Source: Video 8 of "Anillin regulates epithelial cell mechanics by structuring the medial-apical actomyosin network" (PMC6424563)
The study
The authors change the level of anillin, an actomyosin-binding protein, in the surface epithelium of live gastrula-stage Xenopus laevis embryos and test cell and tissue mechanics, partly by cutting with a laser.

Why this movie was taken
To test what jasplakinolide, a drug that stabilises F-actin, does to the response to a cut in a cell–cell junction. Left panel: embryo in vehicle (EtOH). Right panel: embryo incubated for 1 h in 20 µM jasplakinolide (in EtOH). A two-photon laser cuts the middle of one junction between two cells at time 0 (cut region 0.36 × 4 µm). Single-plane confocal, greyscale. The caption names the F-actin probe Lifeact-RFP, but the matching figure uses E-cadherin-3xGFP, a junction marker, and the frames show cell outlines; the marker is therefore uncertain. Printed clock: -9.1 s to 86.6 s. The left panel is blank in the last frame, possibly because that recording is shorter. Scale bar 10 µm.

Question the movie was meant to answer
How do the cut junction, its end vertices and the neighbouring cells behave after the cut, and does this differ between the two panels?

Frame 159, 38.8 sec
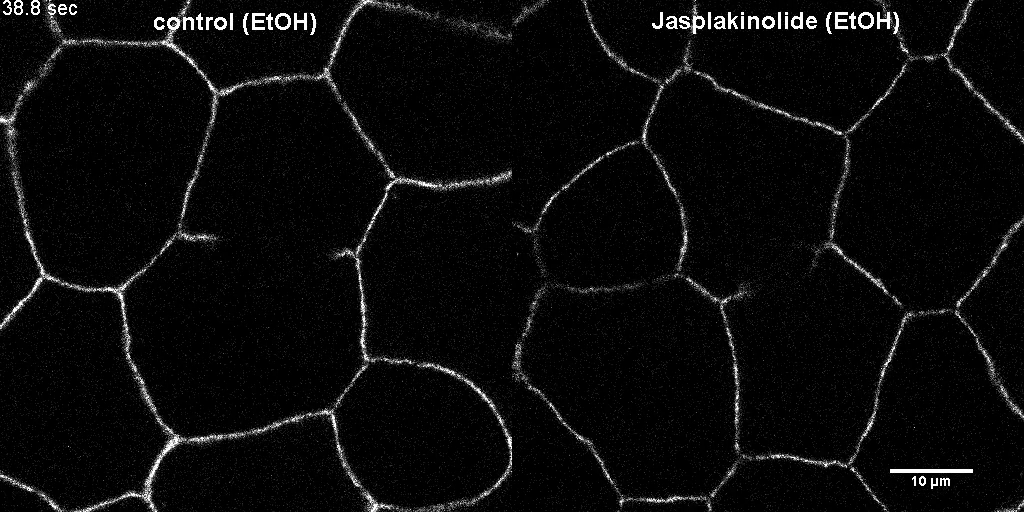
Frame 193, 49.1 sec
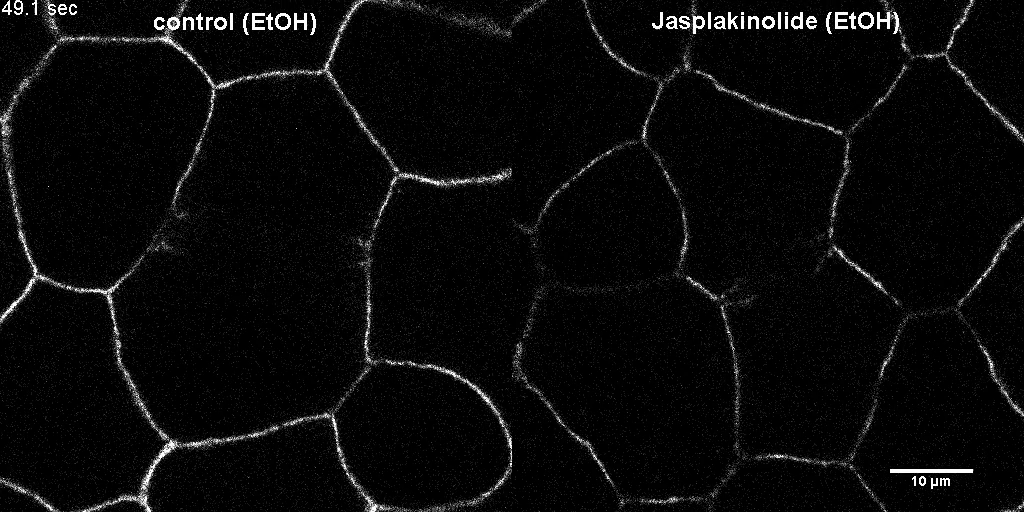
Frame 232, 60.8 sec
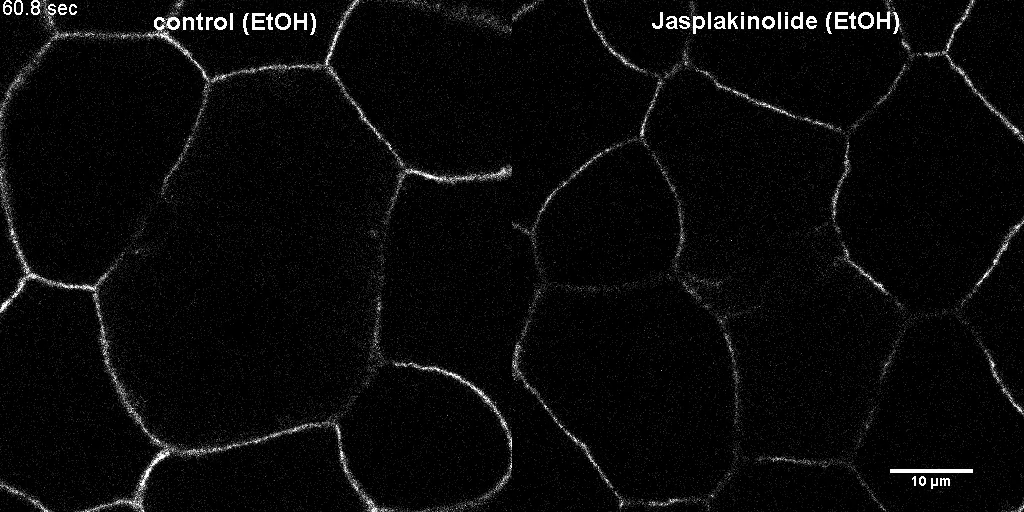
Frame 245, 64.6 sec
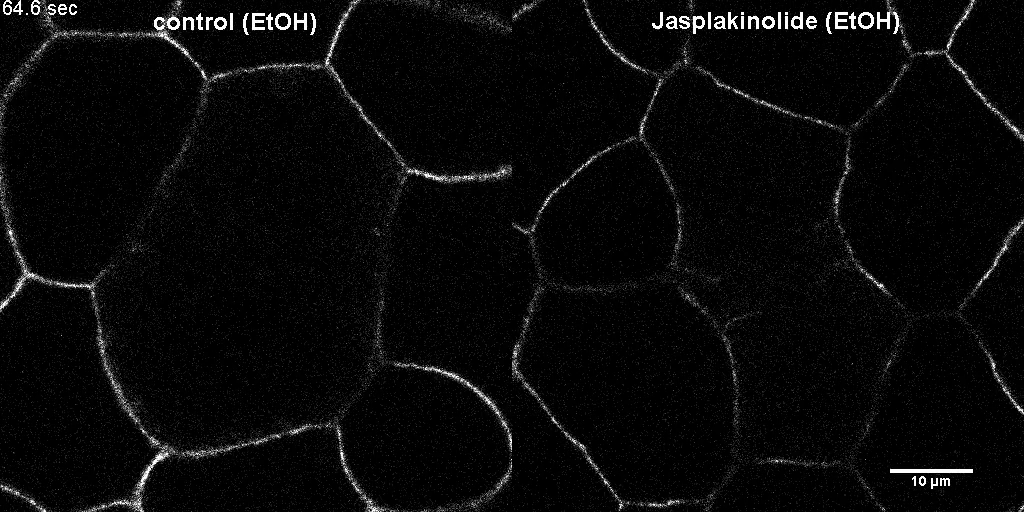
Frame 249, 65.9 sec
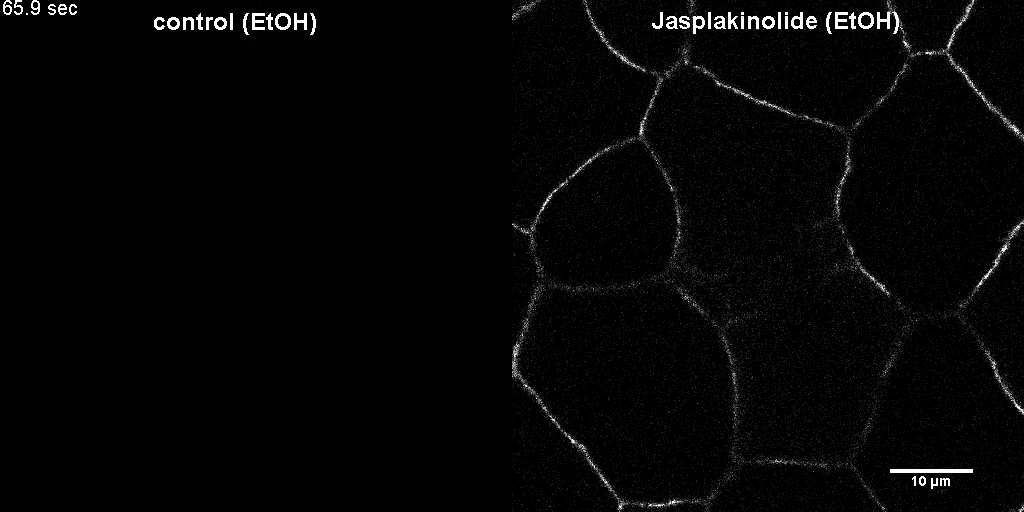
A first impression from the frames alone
Stumps fork at nearly the same time in both embryos despite very different vertex movement. Seen: stumps splay into two strands at about 43–45 s in both sheets, although only the control vertices had separated. Control borders part at once, while treated borders wait until about 56 s. Inference: forking may be timed by something other than vertex displacement, such as spreading local damage, delayed loss of adhesion after wounding, or pull across the junction. Jasplakinolide may then act on the later yielding step, not on when the contact splits. With one embryo each, coincidence is possible.

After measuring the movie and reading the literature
Cut junction stumps peel apart, not on cue
After a laser cut, the leftover ends of a frog cell–cell junction peel into two strands in both an untreated and a drug-treated embryo; the first splits are staggered from about 17 to 45 seconds although the splits show beside the vertices at similar times, and the paper already describes this peeling.

When a junction between two surface cells is cut, the stumps at its ends can be drawn lengthways by tension along the junction, or peeled open sideways as the two cells let go. The first reader saw stumps fork at 43–45 s in an untreated and a jasplakinolide-treated embryo, although only untreated vertices had moved, and suggested that something other than displacement times the fork.

What cannot be tested comes first: there is one junction per embryo, so neither a fork-time distribution nor a drug effect can be established, and no force, calcium or depth was recorded.

The forks are real on 4 of 4 stumps; the same test gave 0 of 1,280 hits on uncut segments. Control vertices had moved about 6 µm apart by 42.7 s, while treated vertices did not move measurably until about 50 s. So 2 of 2 treated stumps fork without displacement, and that part of the inference holds.

Simultaneity depends on what is timed. First forks come at 16.8 and 37.5 s in the treated embryo and 42.7 and 45.2 s in the control. The treated right stump is Y-shaped well before frame 173. It first forks as that panel drifts out of focus and is lost at the strictest threshold, but persists after refocusing at 24.6 s. Against my reading, splits beside the vertex are close in time, 42.7–46.5 s on 4 of 4 stumps at the loosest threshold, fewer at stricter ones. That is what the reader noticed. Other cuts do not keep this time: published controls fork by about 14 s and between 25.9 and 31 s, an overexpressing embryo by 9 s, and Video 1's control stumps fray by eye at 10–15 s without splitting to the vertex by 44 s.

The likely account is local peeling, probably under sideways pull from the cells' apical actomyosin; the pull is inferred. Splitting runs from tip to vertex in the 2 treated stumps; the 2 control stumps open near the vertex almost at once. A common timer is possible but unlikely, about 10%.

The paper reports the biology. It calls forking 'splaying', finds it equally common with and without jasplakinolide, and states, citing this movie, that in some cases vertices separate only after sideways parting near the vertex. That is the reader's 'later yielding step'. In the treated embryo the strand bases part gradually over about 45–55 s, before the vertex yields, so a sharp 56 s parting is too precise.

Verdict: forks and displacement-independence confirmed; simultaneous first forking not; a shared clock unsupported; nothing established beyond the paper.

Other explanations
1) Shared timer (spreading damage, wound signal, delayed adhesion loss). For: near-vertex splits at 42.7–46.5 s, 4 of 4 at the loosest threshold, despite 6 µm versus no vertex movement. Against: one end of the treated junction first forks 21 s before the other; other cuts fork at 9–31 s; Video 1 control stumps are not split to the vertex at 44 s. About 10%.
2) Chance coincidence of near-vertex splitting in two junctions. Cannot be excluded with N = 2; it is part of the preferred explanation.
3) Focal-plane effect. For: both panels dim, treated panel drifts and is refocused, no z-stacks; the early treated-right fork starts in that drift. Against: fork persists after refocus, strands diverge on separating bases, 0 of 1,280 sham hits including during the drift, no brightness step at 40–46 s. About 8% as whole explanation; may shift first-visible times by seconds.
4) Vertex displacement triggers forking. Against: 2 of 2 treated stumps fork without it. About 2%.

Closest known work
PMC6424563 (source paper, opened): same phenomenon, this movie cited, same order (sideways parting, then vertex movement), same non-effect of the drug on how often stumps splay. Left as new: only the fork times, which N = 2 cannot establish. PMC5361196 (opened by keyword; cadherin tension in Xenopus epithelium): the two passages returned concern imaging lasers, no junction cutting. PMC3817131 (abstract in search only, not opened): jasplakinolide reduces junction redistribution in Drosophila amnioserosa; no laser-cut peeling in the abstract. Five searches returned no other description of stump peeling.

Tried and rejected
Shared refocus or brightness event at 43–45 s: none in either panel. File repeats: only regular hold frames. False positives: sham test on uncut segments, 0 of 1,280. Threshold sweep: kept three stumps and near-vertex times roughly stable, but the treated right stump vanished at the strictest setting. Two-Gaussian fit: scattered isolated hits (control right r=38 px, 24–30 s; control left r=44 px at 34.9 s; control right r=26 px at 40.1 s), output cut off before the treated right stump; secondary only. Video 1 automated test: one isolated hit, missed visible fraying, so its null is not used. A first attempt at it failed with an error. My earlier statement that every stump peels from tip to vertex was too broad: 2 of 4.

